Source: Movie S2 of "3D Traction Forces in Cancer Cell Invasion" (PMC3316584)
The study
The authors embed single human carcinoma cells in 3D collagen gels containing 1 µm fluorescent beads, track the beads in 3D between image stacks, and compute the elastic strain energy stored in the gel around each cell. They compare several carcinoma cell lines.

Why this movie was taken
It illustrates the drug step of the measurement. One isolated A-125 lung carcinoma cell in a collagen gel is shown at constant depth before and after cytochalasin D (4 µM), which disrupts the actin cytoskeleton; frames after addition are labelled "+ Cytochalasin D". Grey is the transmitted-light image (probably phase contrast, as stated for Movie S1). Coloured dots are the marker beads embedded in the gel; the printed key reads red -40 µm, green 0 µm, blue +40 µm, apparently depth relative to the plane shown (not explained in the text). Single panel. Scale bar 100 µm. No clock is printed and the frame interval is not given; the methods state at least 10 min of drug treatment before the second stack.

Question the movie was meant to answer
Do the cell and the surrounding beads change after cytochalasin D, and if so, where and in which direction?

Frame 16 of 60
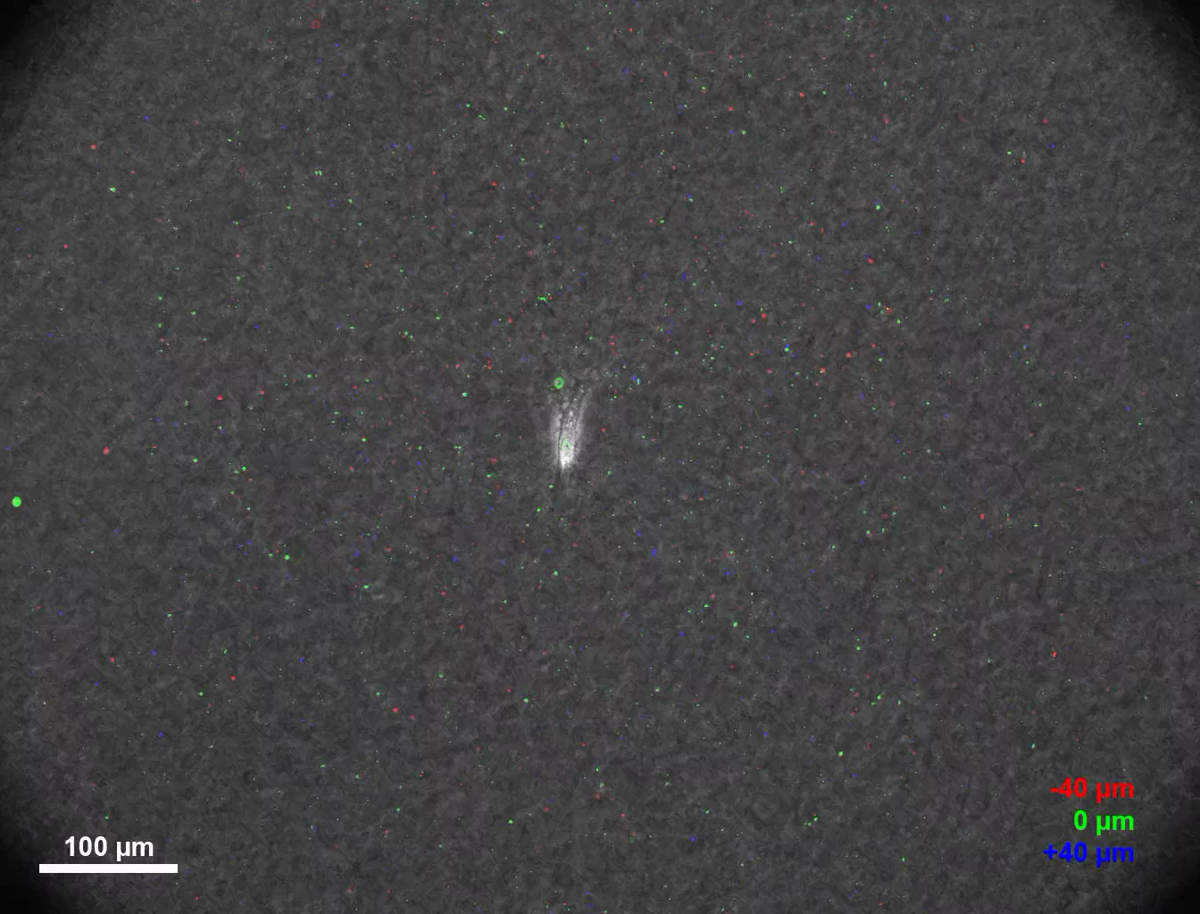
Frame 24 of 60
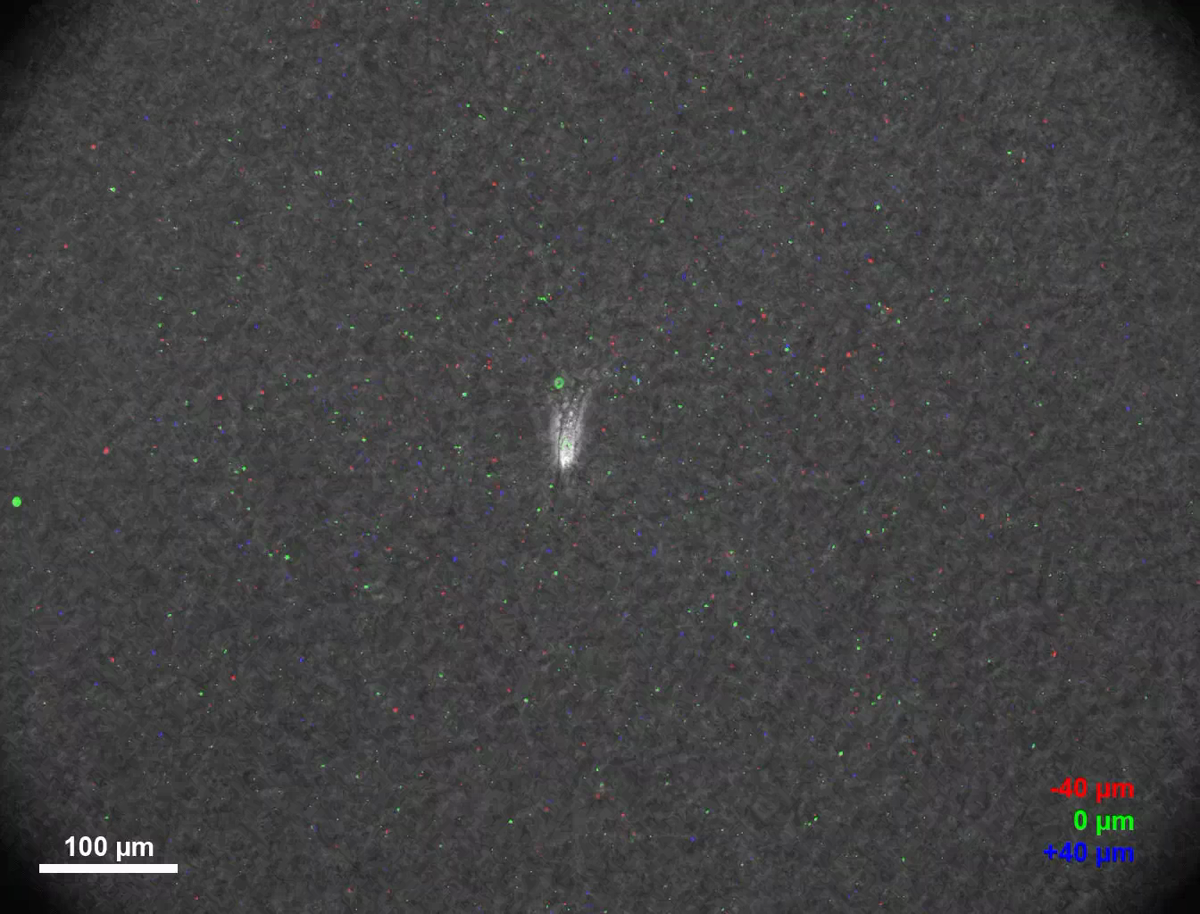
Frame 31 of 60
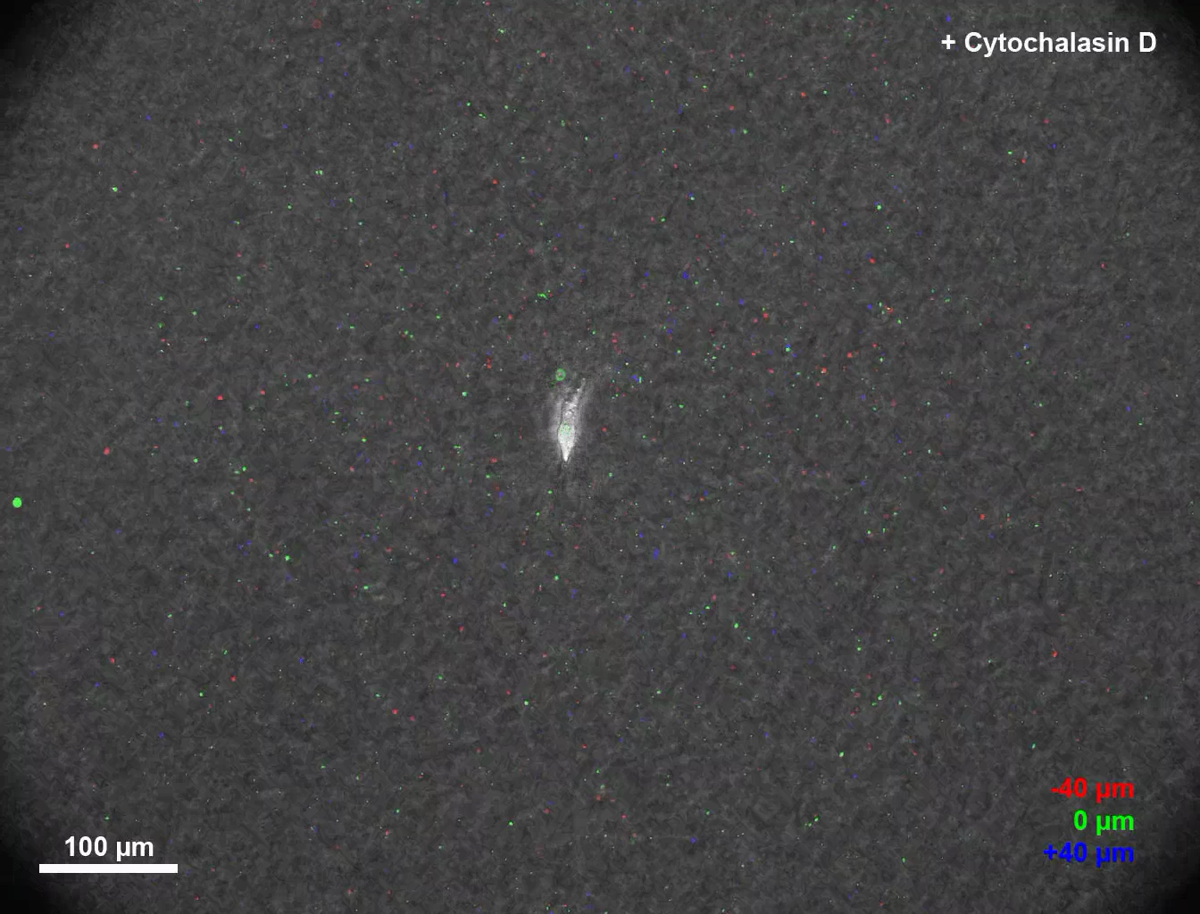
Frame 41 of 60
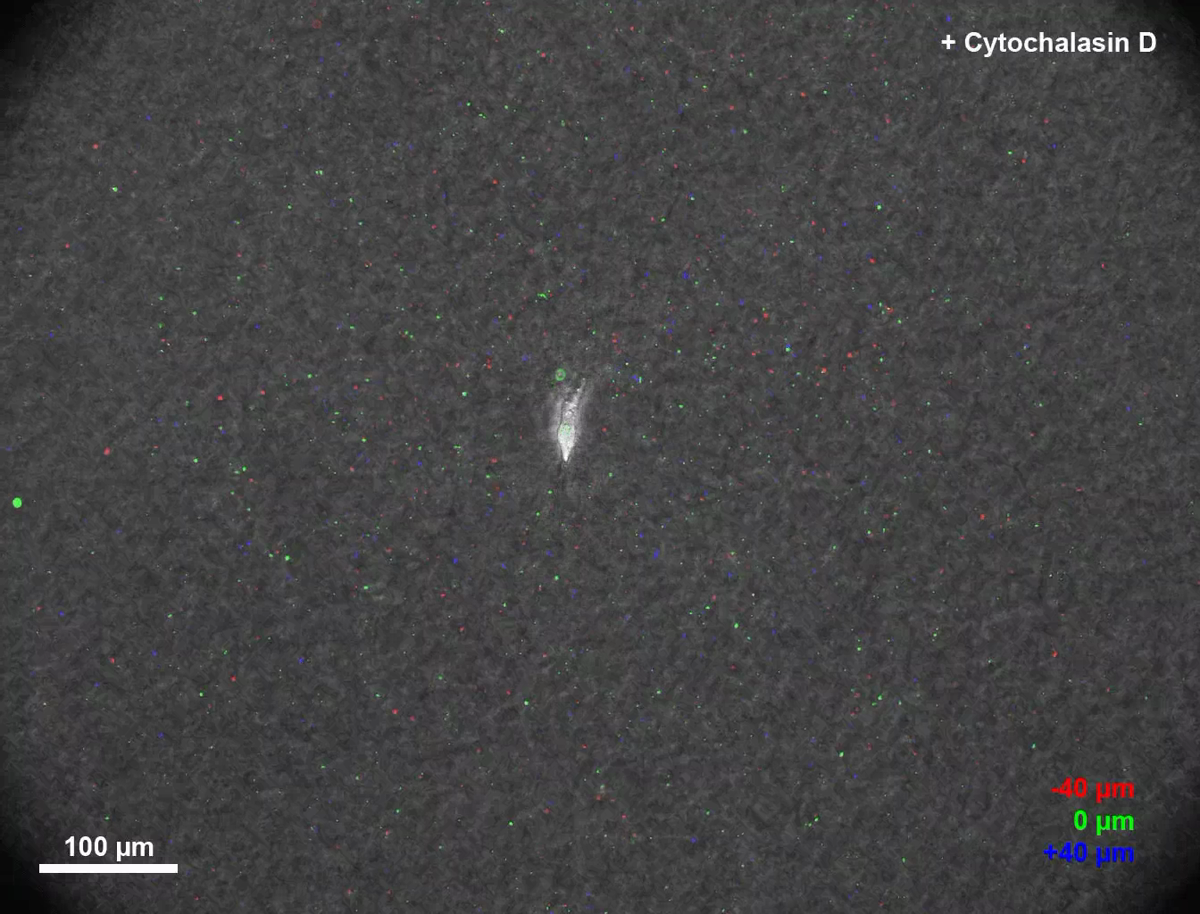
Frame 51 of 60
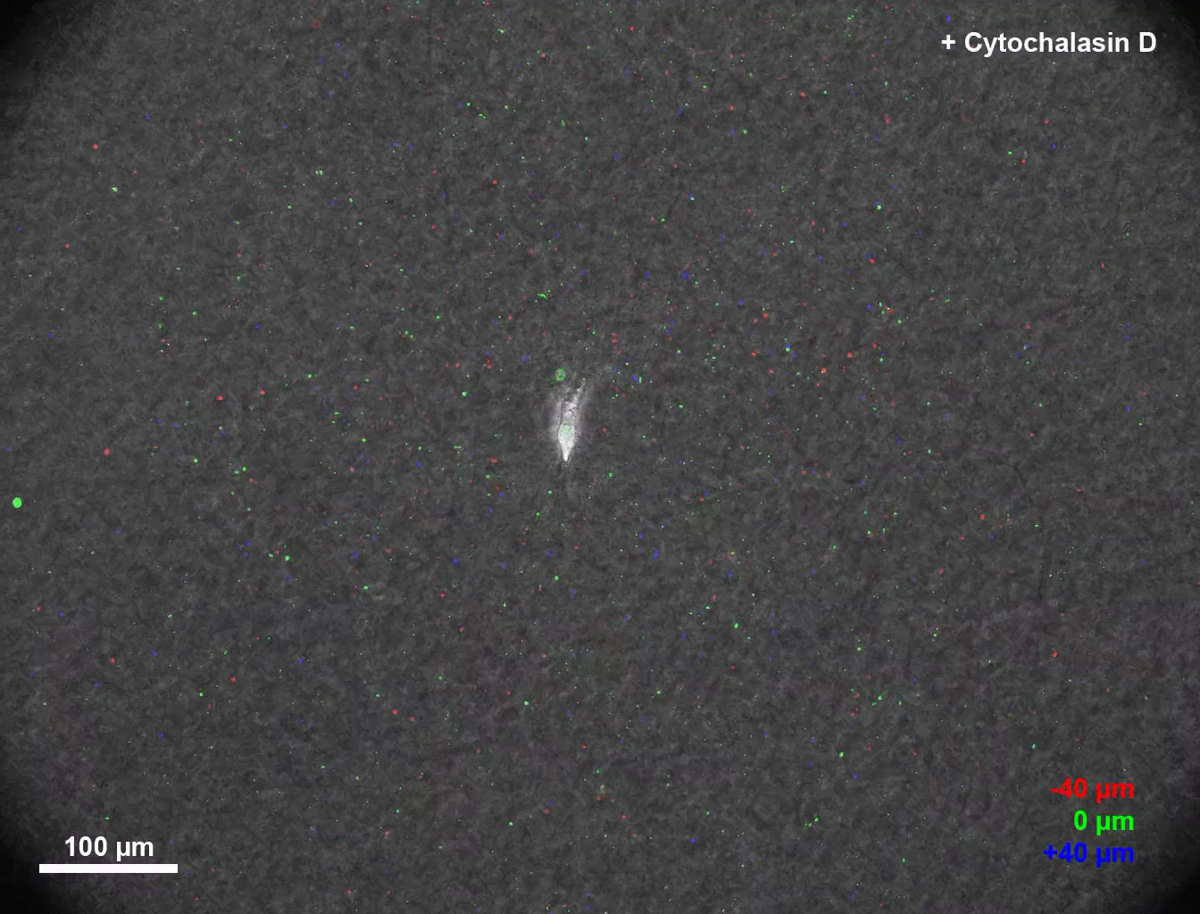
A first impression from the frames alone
Marker-channel material inside the cell moves farther than the cell tip or any measured nearby matrix. Seen: the diffuse, granular marker-channel signal in the bright body shifts about 11 µm toward the fork, against about 6 µm for the tip and 4 to 6 µm for nearby beads. After treatment it sits in a diamond-shaped body with a clear shoulder toward the fork. Inference: the cell interior was rearranged and not simply carried by its boundary. The body, possibly with the nucleus, may have been held off-centre by actin tension, or a collapsing actin network may have pulled it inward. The signal could be engulfed beads, autofluorescence or bleed-through of the bright cell, and its identity decides what this movement means.

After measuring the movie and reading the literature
Cell's inner glow shifts farther than its tip
In the one cell filmed, after an actin-disrupting drug a faint green patch inside the cell sat about 10–11 µm nearer the forked end while the pointed tip had moved 5–6 µm and nearby gel beads at most about 5 µm, but what the patch is, and how much of the extra shift is real motion, stays unknown.

Only one drug-treated cell, seen as one before/after pair, bears on this finding. No label, time course, second cell or post-drug focus stack is available, so cause cannot be tested.

What is seen: after cytochalasin D the faint green patch inside the bright body lies 9.5–11 µm nearer the fork. The pointed tip lies 5–6 µm nearer. The largest of six matched bead displacements within 50 µm is 5.4 µm, and the bead below the tip moves 4.4 µm the other way. The cell tip thus withdraws while the gel beneath springs outward. The body changes from a column to a diamond. The first reader's numbers are right.

Is the interior really moving farther than the boundary? Here the evidence divides. Light quantiles along the cell shift about 9 µm in the soma and 6 µm near the tip. But the grey texture under the green fits best at only 6.6 µm, and neighbouring patches scatter. With brightness capped, body and tip shift almost equally, about 9 and 8 µm.

Movie S1 is a focus series of the same cell before drug. Refocusing never pulls the tip toward the fork and moves the whole-cell match by at most 2 pixels, against 6 after drug for each. The post-drug image matches no scanned depth better than 0.86, against 0.949 for the pre-drug image. Retraction is therefore real in this cell. But refocusing by some 20–30 µm does move the body patch 8–10 pixels with a fit nearly as good as the drug pair's. The smaller focus sensitivity of the light quantiles does not remove that doubt, since S1 is partly saturated. The extra interior shift may therefore be partly a change of section.

The green's identity is open. It does not follow brightness, and equally bright cytoplasm lacks it, against bleed-through. Its partly hollow shape and the dimming of a nearby defocused bead allow a bead at another depth or changed particles. S1 shows none, but loses most beads too.

Best reading: retraction and rounding of the cell body after tension is lost. Nuclear release or inward collapse is speculation. The source reports that the cell relaxed; figures opened plot gel and population measures. Body translation on tension release is known with another trigger. What is left as new is a single unexplained green displacement.

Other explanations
1) A different section or different particles in view after drug (about 25% as cause of the green excess). For: pre-drug green is a partly hollow arch, like the defocused ring bead; that bead's peak drops 106→63, so local depth may have changed; focus mimics the body-patch shift. Against: similar green sum (3078 vs 3143) and shape r 0.75–0.82; focus does not reproduce the tip shift. 2) Bleed-through or scatter from the brightest part (about 10%). Against: green excess uncorrelated with grey beneath (r -0.03, +0.07); equally bright neighbouring zones have excess only 0.1–0.7. For: no direct spectral test. 3) Compression artefact: limits precision; unlikely to create 14 px when other beads track consistently. 4) Stage drift: excluded, median distant-bead displacement about 1 µm. 5) Nucleus or organelles released by, or dragged in by, actin (about 10–15%): no label, untested.

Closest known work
Nearest opened: PMC3316584 (source, passages): same cell and drug; reports relaxation of cell and gel. Left over: the in-cell green displacement measured against tip and beads. PMC6414652 (opened, passages): sudden rear adhesion failure with matrix recoil translates the cell body, and it cites older work on elastic recoil of the body; same kind of tension-release translation, different trigger, cells and matrix. PMC11338266 (opened, passages): pulling and pushing forces on labelled cancer-cell nuclei in confinement; related concept, no cytochalasin passage returned. PMC9110550: search abstract opening only; actomyosin deforms and translocates the nucleus in 3D collagen.

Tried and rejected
Focus alone as cause of the tip and whole-cell shift: rejected. Focus as cause of the extra interior shift: could NOT be rejected; my earlier quantile control was too favourable to rely on alone. Drift and brightness-following rejected. In-cell green in S1: absent (0–1), but most beads are also nearly lost there (0–15) and 21–41% of the patch saturates, so uninformative. First tracking script printed nothing and was rerun.

